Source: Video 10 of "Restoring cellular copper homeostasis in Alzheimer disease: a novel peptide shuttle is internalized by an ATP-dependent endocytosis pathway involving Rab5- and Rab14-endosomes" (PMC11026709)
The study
The authors built a cell-penetrating peptide, AKH-αR5W4, meant to carry copper(II) into cells, and ask by which route it enters cultured cells, using drugs, gene silencing and Rab markers.

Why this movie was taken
It is one of the drug treatments in PC12 cells, a sympathetic neuronal cell model. Living cells were pre-treated for 45 min with 5 µM GPN, a compound used to disrupt lysosomes, then given 10 µM peptide for 5 min. Red is the peptide, labelled with Rhodamine B; there is no other marker. Single panel, confocal. The printed clock (min:s, described as time after peptide addition) runs from 00:00 to 19:50, about 10 s per frame over 120 frames, although the legend says every 30 s. It is unclear whether peptide is still in the medium during filming. No scale is given.

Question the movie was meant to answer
Where does the labelled peptide go over about 20 min in PC12 cells treated with GPN, and does it enter them?

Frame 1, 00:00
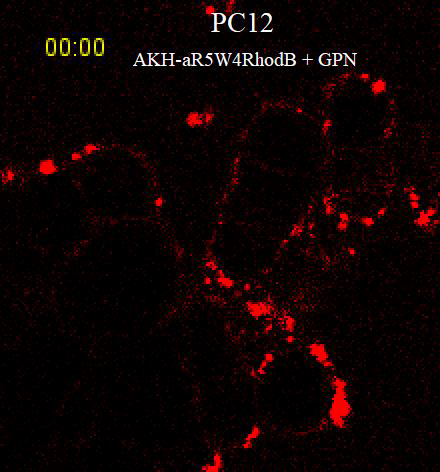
These PC12 cells, growing in a cluster, are meeting a short cationic peptide that at this moment mostly decorates their surfaces. Its AKH part is a copper(II)-binding motif. The arginines of αR5W4 should be drawn to anionic lipids and surface glycans, while its tryptophans can insert into the outer leaflet. From there, peptides of this class can cross the membrane directly or be taken up by endocytosis, which would carry them through endosomes toward lysosomes. GPN tests whether that last compartment matters. It is classically described as a cathepsin C substrate that swells and bursts lysosomes, though other work finds it raises lysosomal and cytosolic pH without cathepsin C or detectable rupture (PMC6382017). Nothing here reports whether the lysosomes are actually disrupted.

At clock zero, rhodamine-labelled peptide traces thin, faint rims around several cells, with much brighter patches along the edges and where neighbours touch. Many cell interiors are darker than the surrounding medium, which glows faintly, so some peptide is probably still dissolved outside and little has reached the cytoplasm. The patches are probably peptide clustered on membrane or trapped between cells, but some smaller spots near the contacts could already be endosomes just beneath the surface; without a membrane marker, one optical section cannot separate these. Later filling of the interiors, or inward-moving spots, would indicate entry.

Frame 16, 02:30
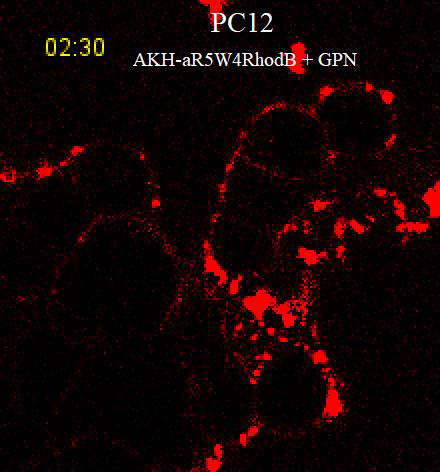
The PC12 cells are gathering more peptide at their surfaces and contacts, with no sign yet that it fills the cytosol. Rims around the upper cells have become brighter and more continuous, while the seam between two of them, faintly marked from the start, has hardly strengthened; peptide therefore seems to load the exposed membrane faster than the narrow cleft where two membranes face each other. Binding to surface glycans and anionic lipids would explain the gain on the rims, supplied by peptide still in the medium, which remains faintly fluorescent.

The strongest gain is at the central junction, where patches enlarge, small spots multiply beside the lower cell, and a grainy band develops after about a minute. Between about 01:50 and 02:10 a separate compact patch appears between that junction and the right-hand spots and stays, perhaps a peptide cluster on membrane coming into the section or an aggregate that has stuck. The band could be membrane lying flat in the section, or a thin process coated with peptide. The spots could be early endosomes, but none can be followed moving inward. A slight focus shift could contribute to the gain. The rounded interiors are still darker than the medium, so any entry so far is slight, and GPN has not prevented surface binding.

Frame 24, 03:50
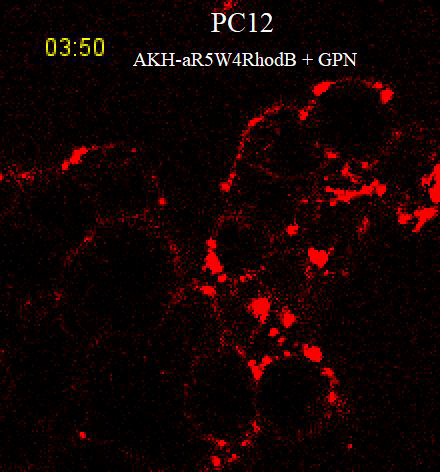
The PC12 cells still hold most of the peptide on their surfaces and at contacts, and the apparent rearrangement here is probably not trafficking. Around 02:40–02:50 the central patches fuse into one thick band, which separates again by 03:00, an early reversible change of this kind. Then, between 03:10 and 03:20, patches shrink or vanish across the cluster, a neighbour's rim emerges beside the lower round cell, and a beaded line appears near the right-hand contact. So many distant cells are unlikely to remodel together, so a shift in focal plane is the simplest reading. The cells now show a different level of their curved membranes.

By 03:50 that line has thickened into a branching streak, probably peptide coating a cell border or short process, though continued drift could explain this. The grainy central band has largely faded, which favours my earlier suggestion of membrane lying flat in the section. Spots between the central junction and lower cell remain, but none can be tracked inward. The rounded interiors stay dark in this plane too, so there is still no visible cytosolic filling.

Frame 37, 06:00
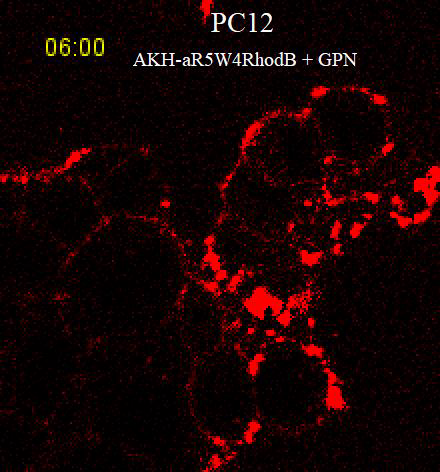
The PC12 cells keep collecting peptide along their borders, and the first sign of a slower change inside them is appearing. The outer rims of the upper cells and the large left-hand cell become more continuous, and the upper-left rim gains a lasting thick patch from about 05:00. These gains suggest continued binding or lateral clustering, although a drifting plane could contribute.

Near the right-hand contact, the branching streak breaks into beads, mostly after 05:00, as separate spots accumulate along a line below it. That alignment suggests peptide on a cell edge or thin process rather than endosomes scattered through cytoplasm, but endosomes beneath the membrane remain possible. Farther right, patches form an arc around a dark space by 06:00, perhaps the profile of a process or bleb; nothing ties it to a GPN-swollen lysosome.

The central patch grows and shrinks between frames, so its present size is weak evidence of accumulation. In the large lower-left cell, a faint haze has grown to about three times its starting level and now matches the medium, while a darker area beside it, probably the nucleus, has hardly changed. This could be early uptake into the cytoplasm or blurred light from membrane above and below. No spot can be followed inward, so entry remains unproven.

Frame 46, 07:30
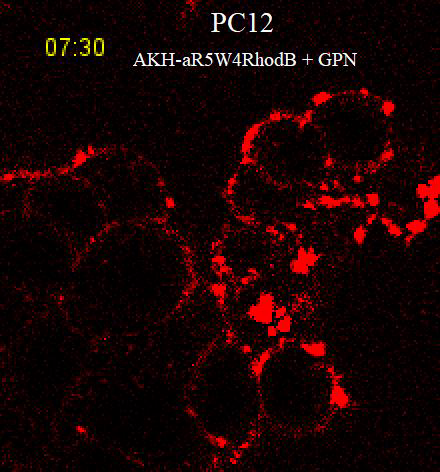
The PC12 cells still hold peptide at their borders, and most of the apparent reshuffling is probably the optical section moving up and down through them. Around 06:40 the right-hand beads join into a nearly continuous line and the grainy band beside the central patch is weak. By 07:20 the line is broken again, the spots beneath it return and the band thickens, much as at 06:00; 10 s later this largely reverses. Cells would hardly rebuild and undo the same pattern so quickly. My earlier reading of spots accumulating below that line as peptide build-up is therefore weakened, and the arc opening into a V argues against a stable bleb.

Some gain may be real: a patch between that line and the central junction enlarges by 06:20 and stays large through both planes, consistent with peptide clustering. At 07:30 several cells show fuller rims and seams with neighbours, still partly plane-dependent. Most rounded interiors remain darker than the medium, but the haze in the large lower-left cell has edged above it. That gain continues through the focal swings, so it is less easily explained by a change of plane.

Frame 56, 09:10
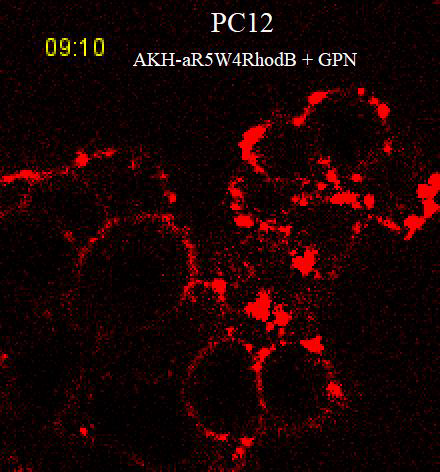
The PC12 cells still carry the peptide on their borders. Another swing of the optical section explains the largest changes, and also reveals a cell edge. The central patch and grainy band swell at 07:50 and subside by 08:20. Between 08:40 and 08:50 the upper-left rim patch thickens and hooks inward while nearby outlines shift, too abruptly and widely for binding or endocytosis alone.

From 08:20 the left arm of the V extends as a curved rim, and by 08:50 it partly encloses a dark, rounded profile beneath the beaded line. This is probably another cell body, so I would correct my suggestion of a process or bleb: the V's dark space is more likely outside the cells. A peptide-coated strand also links the large left-hand cell to its neighbour through 09:10, perhaps a contact or short process.

The patch between the beaded line and central junction persists across planes, supporting a real peptide cluster. Faint speckle near it could be grazed membrane or small endosomes. The large lower-left cell is now about four times brighter inside than at the start, with a few compact specks beside an unlabelled area that is probably its nucleus. Small endosomes would give this pattern, though none is seen arriving.

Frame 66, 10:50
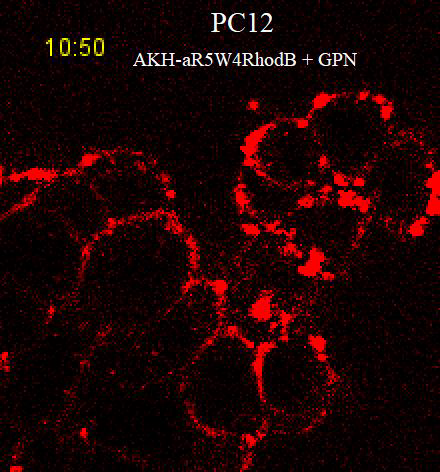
The PC12 cells still show peptide mainly outlining their borders, and a deeper or shallower section now reveals more of those borders. From 09:30 to 10:30 the rim beneath the right-hand beads lengthens into a thick streak, which could be peptide gathering on that edge. By 10:50, however, it has faded, while the right-hand cell gains a faint upper rim around a dark interior and the central patch shrinks, so a focal shift is the simpler cause. The inner border of the upper-left cell closes gradually from about 10:00, and the seam between the two lower cells strengthens.

The strand beside the large left-hand cell now arches down to the lower pair, so it is probably the border of a wedged-in cell rather than the short process I suggested.

Labelled particles appear briefly outside the cells at 09:30 and 09:40, and another lies beside the upper-left cell at 10:50. Some surface patches may therefore be adhering peptide aggregates or membrane fragments. The faint signal in the large lower-left cell keeps rising through the focal shift and remains absent from its probable nucleus. That fits peptide collecting in cytoplasmic compartments, although blurred surface membrane is not excluded.

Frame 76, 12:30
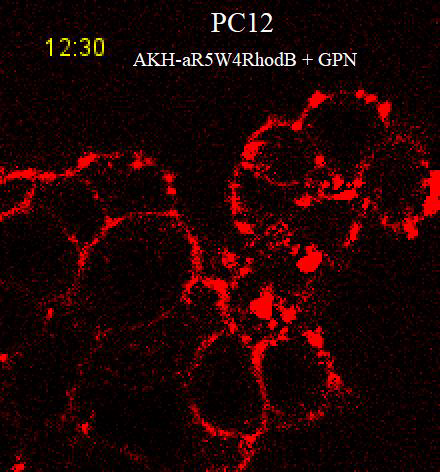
The PC12 cells still carry the peptide on their borders, and a brief excursion of the optical section now shows how easily surface label can mimic uptake. At 12:10 the upper-left cell abruptly fills with grains and spots while the central patch shrinks. The grains largely clear within 10 s, too fast for endosomes to form and disperse, so they were probably peptide on that cell's curved surface, cut obliquely.

In the same plane, beads from the left rim run down to the persistent patch and almost encircle the dark profile beneath the beaded line. This strengthens the reading of that profile as a cell body and places the patch on its border, as a surface or contact cluster.

By 12:30 the right-hand cell's outline is fuller, and new spots lie beside the large left-hand cell near the central junction. These could be contact membrane, adhering particles or early endosomes. A free particle passes outside the cells at 11:10–11:20. Several rounded interiors remain darker than the medium, but the large lower-left cell is now about five times brighter inside than at the start, with specks around its unlabelled probable nucleus. This gradual signal does not jump as the upper-left grains did, so limited uptake is plausible there.

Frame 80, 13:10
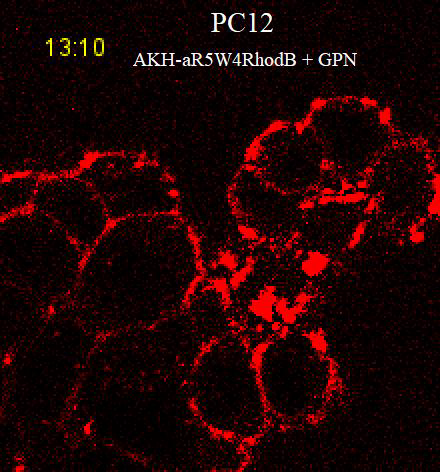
The PC12 cells still hold most of the peptide at their surfaces and contacts, and this interval mostly shows the optical section swinging through those surfaces again. At 12:50 the rims of the two lower cells are nearly complete and a continuous strand joins them to the central junction. By 13:00 that strand has begun to break up, while an elongated streak appears beside the large left-hand cell and, by 13:10, the beaded line lengthens and the central patch merges with its neighbours. Such coordinated changes within 10–20 s are too widespread for peptide transport.

The spots beside the large left-hand cell fade by 12:50 and return by 13:10, favouring contact membrane or surface clusters moving through the plane over new endosomes. The patch on the border of the dark profile persists throughout.

Inside the large lower-left cell, specks are present at every step of this swing, gathered in the cytoplasm above the dark, probable nucleus. Surface membrane cut obliquely should come and go with the plane, so small endosomes are a better reading here, although none can be tracked. Several other interiors remain dark.

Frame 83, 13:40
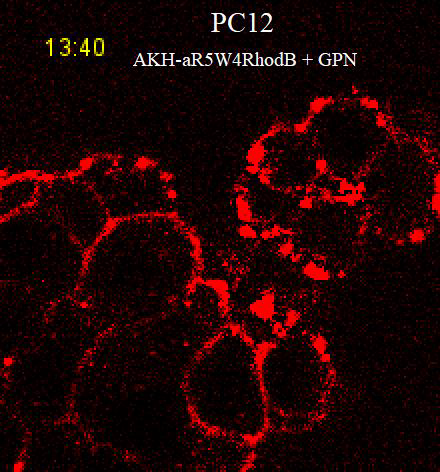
The PC12 cells still keep most of the peptide at their surfaces and contacts, and another focal shift now traces their borders more completely. Most of the change comes between 13:10 and 13:20, when beads appear from the left rim toward the persistent patch, the spots beside the large left-hand cell fade, and the right arm of the central patch shrinks. By 13:40 the beads form a chain and the patch lies flattened along it, repeating the arrangement seen at 12:10. That recurrence supports a cell border studded with peptide clusters, rather than a row of newly formed endosomes.

The strand from the large left-hand cell now runs into the lower pair, whose left member is almost fully outlined, as expected where cells press together.

The specks inside the large lower-left cell are still there after this shift, in about the same number, while its probable nucleus stays dark. Their persistence weakens the idea of obliquely cut surface and favours small endosomes, but no speck is seen leaving the membrane, so the route in is not shown.

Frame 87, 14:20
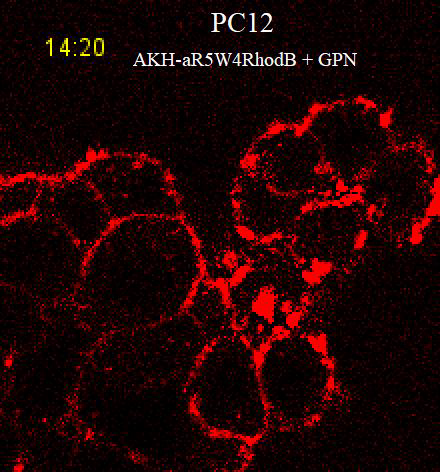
The PC12 cells still hold the peptide mainly at their borders, but the section now grazes a region that complicates the surface-only reading of the central junction. From 13:50 to 14:10 the dark profile beneath the beaded line gains an upper rim and patches on its far side, confirming it as a cell body. The right-hand cell's outline also fills in.

At 14:20 the change is abrupt. The chain leading to the persistent patch thins, grains beside the large left-hand cell resolve into compact patches, and a faint arc appears below the chain. Together with spots near the lower pair, that arc loosely encloses the central patch. I would therefore qualify my placing of this patch at a junction: it may lie on or within another small cell. Peptide clustered on that cell's curved surface is the likelier reading; a large endosomal cluster is possible, but no inward movement was seen.

The two large left-hand cells carry a faint granular signal between rim and darker centre, as cytoplasm around an unlabelled nucleus would; the lower pair remain mostly dark inside.

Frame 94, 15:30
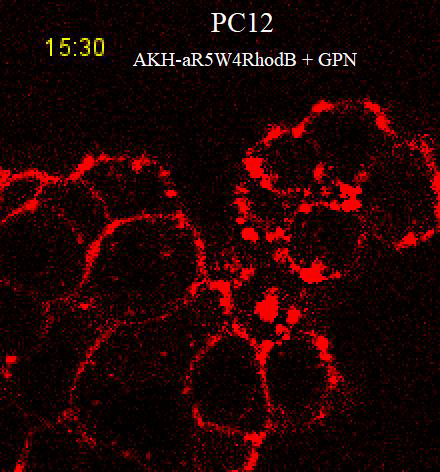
The PC12 cells keep most of the peptide on their borders, and a rare steady minute shows that the main patches are not being trafficked rapidly. From 14:20 to 15:20 they hold their positions, with only modest changes in the beaded line and no spot visibly moving inward. Endosomes often shift over such a time, so this favours surface or contact clusters, although slow or tethered endosomes would look similar.

At 15:30 the section jumps. The cell beneath the beaded line becomes almost completely ringed, with the persistent patch flattened along its lower border, and the right-hand cell and large lower-left cell gain fuller rims. The compact patches beside the large left-hand cell disperse into grains.

The central patch survives the jump while the arc around it disappears, so it is probably a thick peptide cluster; whether it lies on a small cell is still open. The faint specks and haze inside the two large left-hand cells also survive it, sparing the probable nucleus of the lower one. That distribution favours small endosomes or cytoplasmic peptide over one obliquely cut surface, though light from membrane outside the plane may contribute.

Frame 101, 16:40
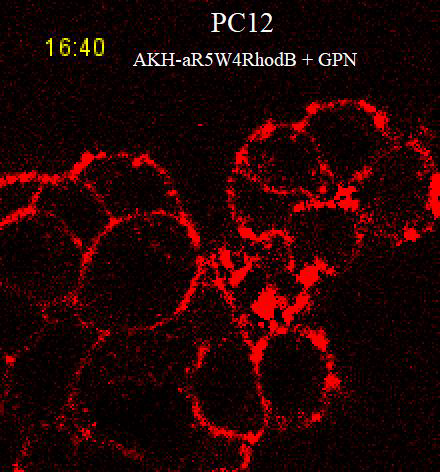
The PC12 cells still keep most of the peptide on their borders, and the optical section crossing them in both directions now shows how several clusters sit on cell surfaces. Little changes until 15:50. At 16:00 the grains beside the large left-hand cell become compact patches. By 16:20 they have faded and the central patch has shrunk, while the chain leading to the persistent patch thickens. At 16:30 the earlier pattern is back. Uptake or release would hardly reverse so quickly.

At 16:40 the chain resolves into a smoother, scalloped rim, and its lower part arches toward the persistent patch. Below it, the persistent patch, a new streak, the central patch and the patches beside the large left-hand cell loosely ring a dark space. This strengthens the idea of a small wedged-in cell, with the central patch on its border rather than inside, although a peptide-lined gap between cells would look similar.

The large left-hand cell is more fully outlined. In the large lower-left cell the cytoplasm is now about six times brighter than at the start and about four times brighter than its probable nucleus. Free small peptide should be able to reach the nucleus, so this contrast hints that most of it is held in vesicles or on membranes; no spot is seen moving inward.

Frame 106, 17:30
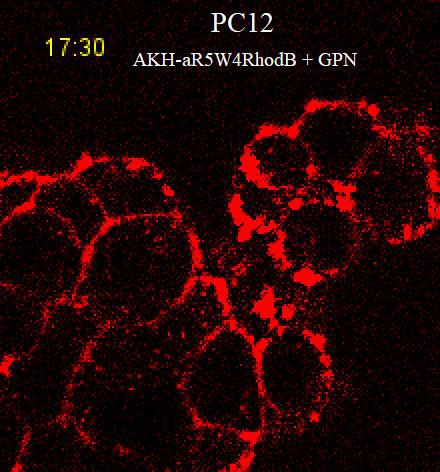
The PC12 cells still hold most of the peptide at their borders, and the section is now cutting rounded cells at a different height. Only modest flicker occurs until 17:10. By 17:20–17:30 the upper-left cell's profile becomes smaller with a thick left rim, while the cell beneath the beaded line becomes a wider, nearly closed ring. The plane is probably nearing the first cell's pole, where membrane is cut obliquely and looks thicker, and the second cell's equator. Those thick patches therefore need not mean newly bound peptide.

The strand from the large left-hand cell thickens into a continuous border reaching the lower pair, whose left member closes at its top, supporting a wedged-in cell there. The patches beside the large left-hand cell fade, so the small dark space above that strand loses its ring; whether it is a cell or a gap remains open.

Specks and a fine haze occupy the cytoplasm of the two large left-hand cells, around darker centres that are probably nuclei. Small endosomes would explain them, but none is seen moving inward, and the centres stay unfilled.

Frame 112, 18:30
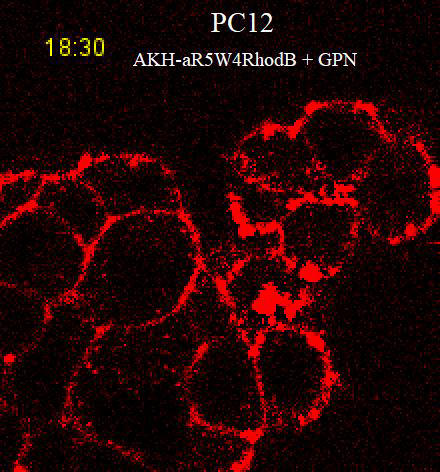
The PC12 cells still hold most of the peptide on their borders, while the cytoplasm of the large lower-left cell continues to brighten slowly. The large left-hand cell's lower border fills in until, by 18:30, a thin ring closes almost entirely around it. Its interior specks become fewer as this happens, so some were probably obliquely cut membrane, although small endosomes could have left the plane.

The abrupt change comes at 18:20–18:30. The upper-left cell's thick left rim breaks into grains along a slightly wider outline, while the cell beneath the beaded line gains a continuous upper border. This supports thick rims being plane-dependent rather than new binding.

The streak beside the large left-hand cell appears, fades and returns, again partly ringing the small dark space with the persistent and central patches. A wedged-in cell remains likely, but a peptide-lined gap is not excluded. In the large lower-left cell the specks grow slightly more numerous and the haze is about seven times its starting level, still sparing the probable nucleus. That strengthens the case for slow uptake in this cell, though none is seen moving inward.

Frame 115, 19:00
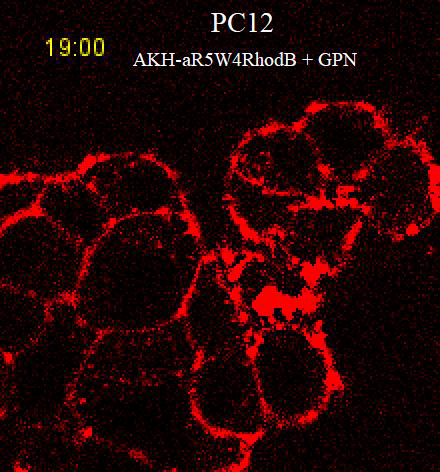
The PC12 cells still carry most of the peptide on their borders, and another shift of the section between 18:40 and 18:50 gives the wedged-in cell its clearest outline yet. A thin peptide-lined border descends along the large left-hand cell, meets the strand at a narrow apex, and encloses a dark wedge above the left member of the lower pair. The wedge may be that member's own upper part or a separate cell, as the boundary between them is faint and incomplete.

Elsewhere, the cell beneath the beaded line loses its left border while its right rim thickens, and the central patch gains a broad right arm. Such simultaneous gains and losses fit membrane passing through the section better than new binding.

By 19:00 grains loosely circle inside the upper-left cell, and specks return inside the large left-hand cell as its right border shifts; obliquely cut membrane and small endosomes are both possible there. In the large lower-left cell, specks line the upper edge of the probable nucleus, where endosomes often gather in other cells, and the surrounding cytoplasm is about twice as bright as the medium. The nuclei themselves stay dark.

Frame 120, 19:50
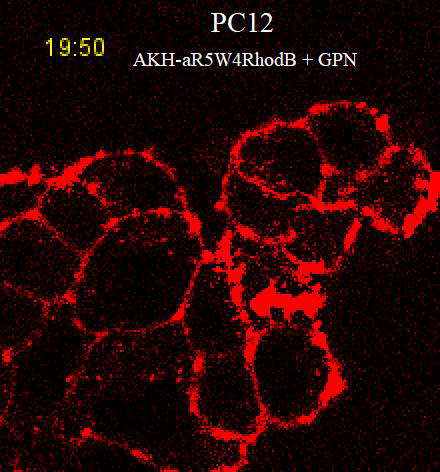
The PC12 cells end the recording with most of the peptide on their borders and a weaker signal in the cytoplasm of some cells. Until 19:30 the wedge's outline breaks into grains. Between 19:30 and 19:40 a final, large shift of the section redraws it; by 19:50 the patches along its right side join into a thick band, while the right-hand cell contracts to a smaller profile with a thick lower-right rim. That cell is probably now cut nearer a pole. The loop of grains inside the upper-left cell thins by 19:40, favouring obliquely cut membrane over endosomes.

The persistent and central patches survive, as expected of stable surface or contact clusters. The large lower-left cell's cytoplasm, about eight times brighter than at the start and twice as bright as the medium, survives the shift too, with specks around a dark probable nucleus. Slow uptake into vesicles is the likeliest cause, but membrane lying above or below the plane could add light, and no spot was followed inward. Because this movie has no untreated comparison and no lysosome marker, it cannot show whether GPN changed uptake, or whether lysosomes are needed for it.

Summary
PC12 cells bind the cationic peptide at their surfaces, probably through anionic lipids and surface glycans. From there it could cross the membrane directly or be endocytosed toward lysosomes, the compartment GPN is meant to disrupt. At 00:00 the peptide forms faint, broken rims and a few bright patches, and many cell interiors are darker than the faintly fluorescent medium, so peptide is probably still available outside. By 07:30 several cells have fuller rims, and by 13:10 many contacts between neighbours are outlined. At 19:50 borders throughout the cluster are thick and nearly continuous. The field's total signal rises smoothly about threefold, which supports continued binding. Abrupt, reversible changes, as at 12:10–12:30 and 16:00–16:30, are best explained by the section moving through curved membranes. The central and persistent patches survive those shifts, so they are probably real surface or contact clusters. A slower change runs beneath this: the cytoplasm of the large lower-left cell brightens steadily, about eightfold by 19:50, and gains specks, while its probable nucleus stays dark. The large left-hand cell shows a similar contrast between cytoplasm and centre. Lysosomal disruption was never visible.

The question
The movie answers this partly. Most of the peptide goes to cell borders and contacts, from broken rims at 00:00 to nearly complete outlines at 19:50. Limited entry is likely: in the large lower-left cell the cytoplasm starts darker than the medium, passes it at about 07:30 and is twice as bright at 19:50, with specks at 13:10, 16:40 and 19:50. This rise does not follow the focal swings. The dark probable nuclei suggest that the peptide is mainly in vesicles or on membranes rather than free in the cytosol. Entry is not proven, because no spot was followed inward and membrane outside the plane could add light. Without an untreated comparison or a lysosome marker, the movie cannot show what GPN changed.

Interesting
1. The haze and specks in the large lower-left cell rise almost linearly and spare the probable nucleus. Slow endocytosis of surface-bound peptide would explain this. Confidence is moderate for the gain, low to moderate for the route. Z-stacks with a membrane dye, a DNA dye and Rab5, plus a rhodamine-compatible surface quencher, would test it.

2. In the same paper's bafilomycin movie, coarse clusters of spots lie inside several PC12 cells at 19:50, whereas here the interior signal is fine and dispersed. The two drugs might leave peptide in different compartments, or the cells and settings may simply differ. Confidence is low: there is one field of each. Matched fields with LAMP1 labelling would help.

3. Binding is uneven: large patches persist at the central junction, while the lower-left cells have thinner rims. Patches could mark glycan-rich membrane, peptide aggregates or trapped debris, and differing cell height could contribute. Confidence is moderate that clusters exist, low about their nature. Heparinase treatment, glycan staining and three-dimensional imaging would help distinguish these.

